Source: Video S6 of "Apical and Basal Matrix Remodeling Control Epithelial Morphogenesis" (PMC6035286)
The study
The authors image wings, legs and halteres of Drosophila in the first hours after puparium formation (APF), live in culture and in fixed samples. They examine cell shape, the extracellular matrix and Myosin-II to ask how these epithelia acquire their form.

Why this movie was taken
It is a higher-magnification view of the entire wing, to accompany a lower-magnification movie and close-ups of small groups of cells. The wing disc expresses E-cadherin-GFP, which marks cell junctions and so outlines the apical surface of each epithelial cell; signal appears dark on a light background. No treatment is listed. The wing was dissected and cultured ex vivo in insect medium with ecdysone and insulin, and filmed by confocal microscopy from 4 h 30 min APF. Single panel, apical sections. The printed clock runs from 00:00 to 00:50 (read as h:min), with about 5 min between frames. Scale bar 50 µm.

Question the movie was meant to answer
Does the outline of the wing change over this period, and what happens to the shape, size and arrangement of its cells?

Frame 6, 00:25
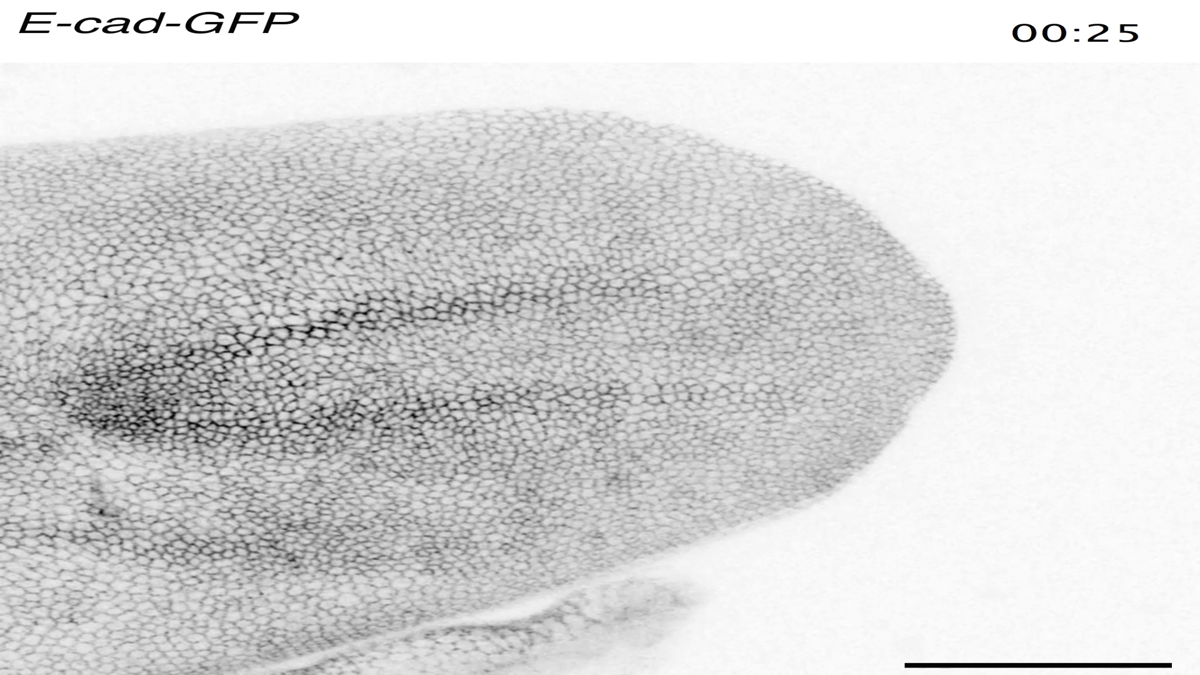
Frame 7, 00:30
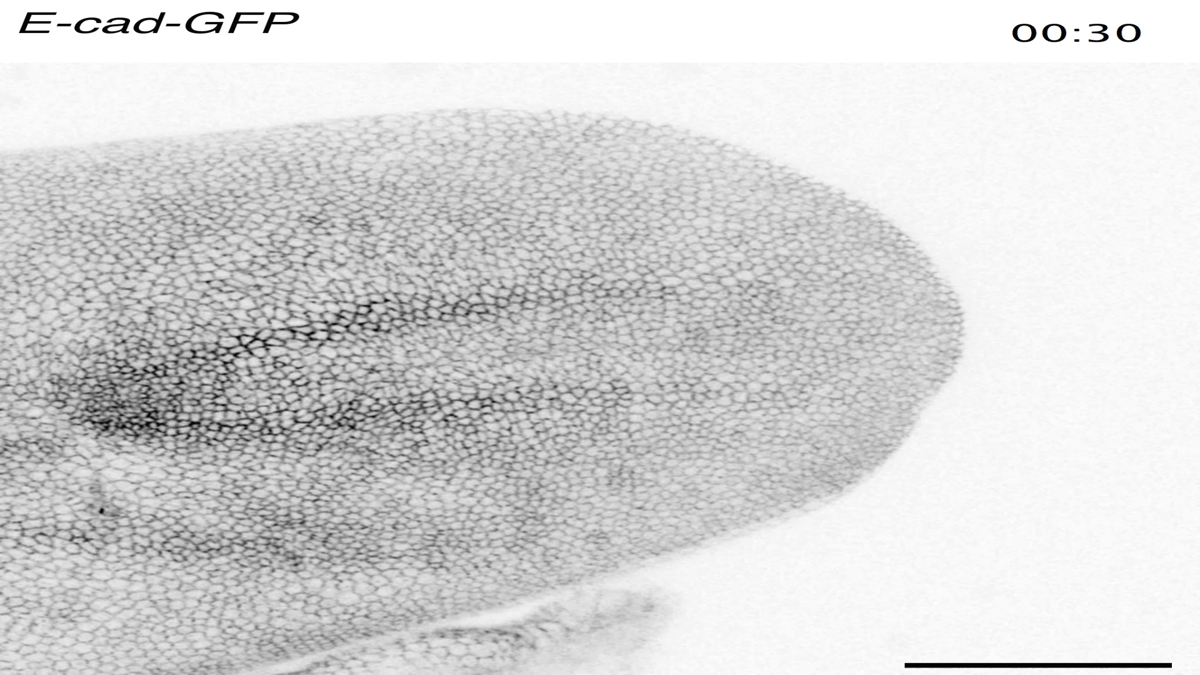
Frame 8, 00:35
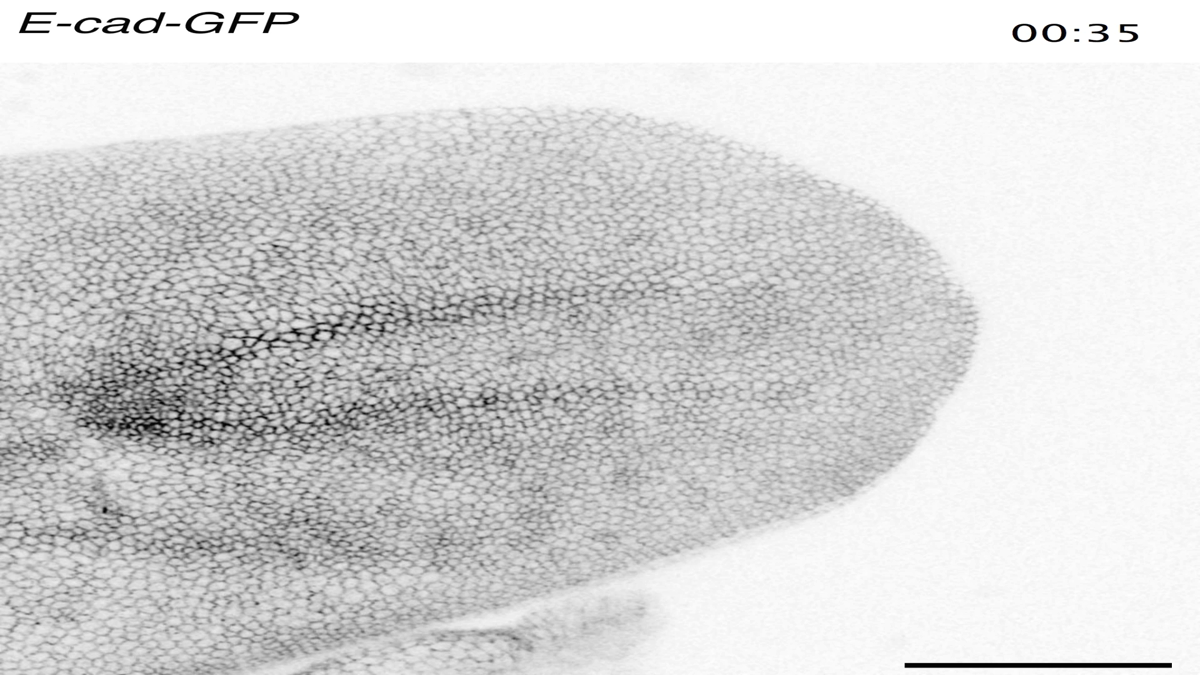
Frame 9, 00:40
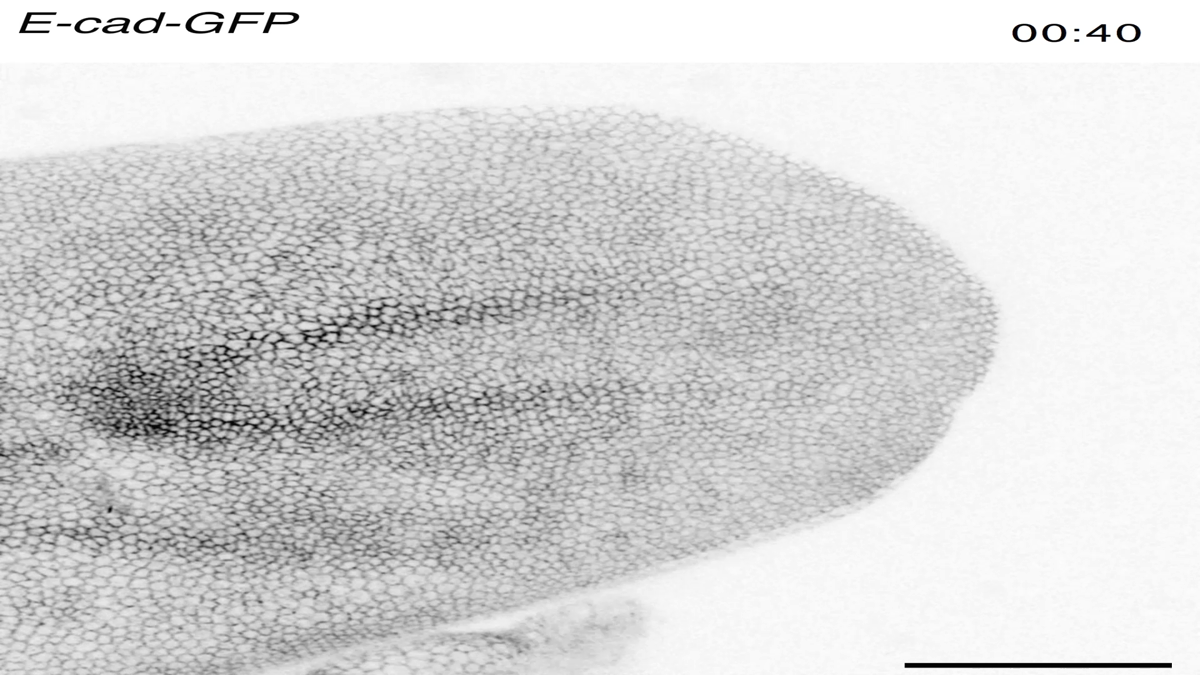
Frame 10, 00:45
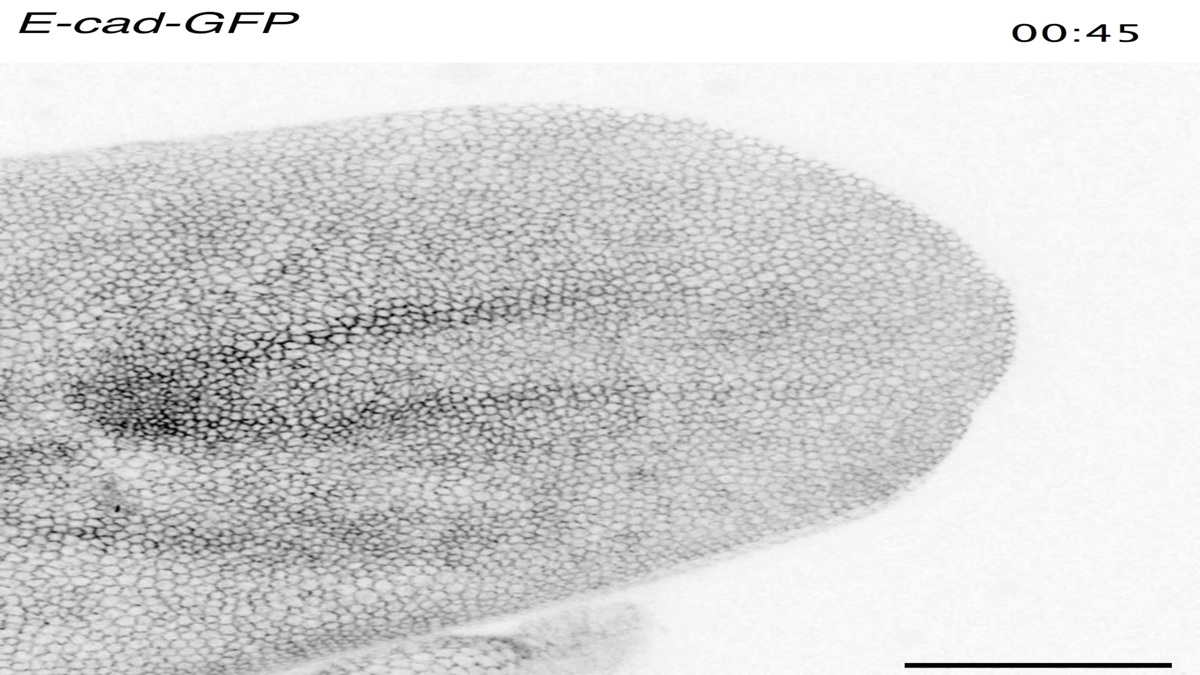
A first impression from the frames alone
Extension and apical enlargement share one proximodistal gradient that is strongest at the tip. After release the tip gains nearly 15 µm, about 4 µm of it drift. Tracked apices enlarge by about 30% near the tip and 18% a little behind it, and do not change near the hinge. No division is resolved and neighbour exchange is at most rare, so spreading of existing cells accounts for much of the gain. Matrix proteolysis is known to be needed for wing expansion, but a uniform release would not by itself predict this gradient. Matrix may open first at the tip, or the last part to be uncovered may respond latest.

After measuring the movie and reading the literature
Wing rim, not only tip, stretches outward
In one cultured fly wing, cell outlines appear to enlarge in a band 20 to 30 µm wide along every visible edge, most at the tip, stretching towards the edge while the centre narrows; whether cells truly spread or a rounded rim merely flattens cannot be told without depth data.

The test this finding needs, cell area on the curved surface, cannot be made from a movie without depth. What follows is projected shape in one wing, with rough repeats in three low-magnification panels.

The first reader saw the tip advance while cell outlines enlarged most at the tip and not near the hinge. The numbers hold. Between frames 6 and 11 the tip moves 14.5 µm, about 4-4.7 µm of it whole-blade shift. Near the tip segmented cells enlarge by 27% and tracked tissue by about 40%; 20-30 µm inside, by 12-13%. The tracks follow true cells (543 of 543 test patches), though the outermost may lock to the edge.

The gradient is misnamed. Strain forms a band along the edge in 4 of 4 sectors, including the hinge-side anterior edge (×1.23), while the centre shrinks by up to 10%. Edge distance explains 79% of the variation, position along the wing 39%, both 81%. A distal excess remains. The band stretches towards the edge far more than along it.

In Video S1 and the Video S7 control the stretch is margin-normal in 9 of 9 sectors and reaches 20% in 7 of 9; the weak two are sides (S1 proximal, S7 top). One Rok-inhibited wing shows it in 0 of 3. Rok inhibition stops flattening and spreading alike, so it cannot separate them.

Two causes are nearly level. A thick rounded rim becoming thin would turn tilted cells face-on; the paper's sections show such a change, and rim cells start small and, at the tip, end rounder. But several measurements go against tilt alone: tip rim cells begin little more shortened than neighbours deeper in (0.85 against 0.90), finish larger than those 30-45 µm deep, and anterior rim cells stay elongated along the edge. I put flattening at 45% and real spreading of a marginal band at 40%; a mixture is likely.

The reader's causes are untested and weak. Hinge-side anterior edge that is bare from the start enlarges too, against late uncovering. Residual Collagen IV in the paper is central, which fits a rim pattern better than tip-first opening.

The paper's Figs 3 and S2 give whole-wing averages, nearly constant from 4 to 6 h, and its model assumes uniform shear. Fuhrmann et al. report expansion with loss of tangential elongation at 4-6 h and no gradient in the dorsoventral boundary. New here is only the tracked map by edge distance. Re-measuring the authors' z-stacks on the curved surface would settle it.

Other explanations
1. Real, directional apical spreading of a marginal band, about 40% as main cause. For: the four 'against' points above; segmented area rises. Against: stretch hugs the edge and follows its normal, as flattening would. A mixture is likely, and the data here do not separate the two.
2. First reader: matrix opens first at the tip, about 7%. For: distal excess here and in S1; Fig 1A shows Collagen IV mostly central/proximal at 4 h. Against: residue at 5 h runs along the centre line, a central-versus-rim pattern. No matrix reporter in this movie; untested.
3. First reader: last uncovered tissue responds latest, about 4%. Against: by eye the hinge-most anterior edge (x below about 360 px) is bare from frame 1, and the anterior proximal sector containing it (x 0-500) still enlarges ×1.23 in frames 6-11; the wings in S1 and S7, mostly bare, show the band. Strain before release could not be measured.
4. Edge locking, new cells rolling into view, or better resolution, about 4% as sole cause. Outermost tracks stay 2-3 px from the edge and tip-ring cell count rises 138→156, so tracked values near the edge may be inflated; segmented values are the safer ones.
5. Rigid drift, under 1%: cannot create local strain.

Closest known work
PMC11637009, Fuhrmann et al. 2024 (passages opened; figures not viewed): nearest. Apical area and elongation on 3D surfaces of fixed everting pouches. Outside the DV boundary, cells expand markedly and tangential elongation completely relaxes between 4 and 6 h APF; in the DV boundary, area expands globally with no gradient, and along-boundary elongation falls by 4 h. Same: expansion with loss of margin-parallel elongation. Left as new: tracked strain by distance from the edge in one live wing after peripodial release, and its absence in one Rok-inhibited wing. The missing DV-boundary gradient argues against a tip-graded programme.
PMC6035286 (source; opened): same wings, thinning and Rok dependence of elongation; no rim map.
PMC13728232, 2026 (passages opened): Collagen IV loss starts in patches, particularly notum and hinge, at an earlier stage; does not support tip-first opening.
PMC7063672, 2020 (passages opened): Stubble and Notopleural degrade apical matrix; no PD gradient in passages read.
PMC4574473 (search abstract only): later pupal flow from hinge contraction.

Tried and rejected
Optical flow returned nothing; patch tracking used instead. Tracking over frames 1-5 failed at step 1→2 (0.23), so those values (apparent shrinkage 0.56-0.83) are discarded. First segmentation on unscaled pixels gave weaker, noisy ratios (×1.09-1.22 in the tip bins, mean area ×0.94-1.11, cell counts rising 180→218 and 63→87); repeated on rescaled images. A check crashed. A possible one-cell slip seen in warped frames was not borne out by the alias test. Neighbour exchange was not counted, so 'at most rare' is untested.

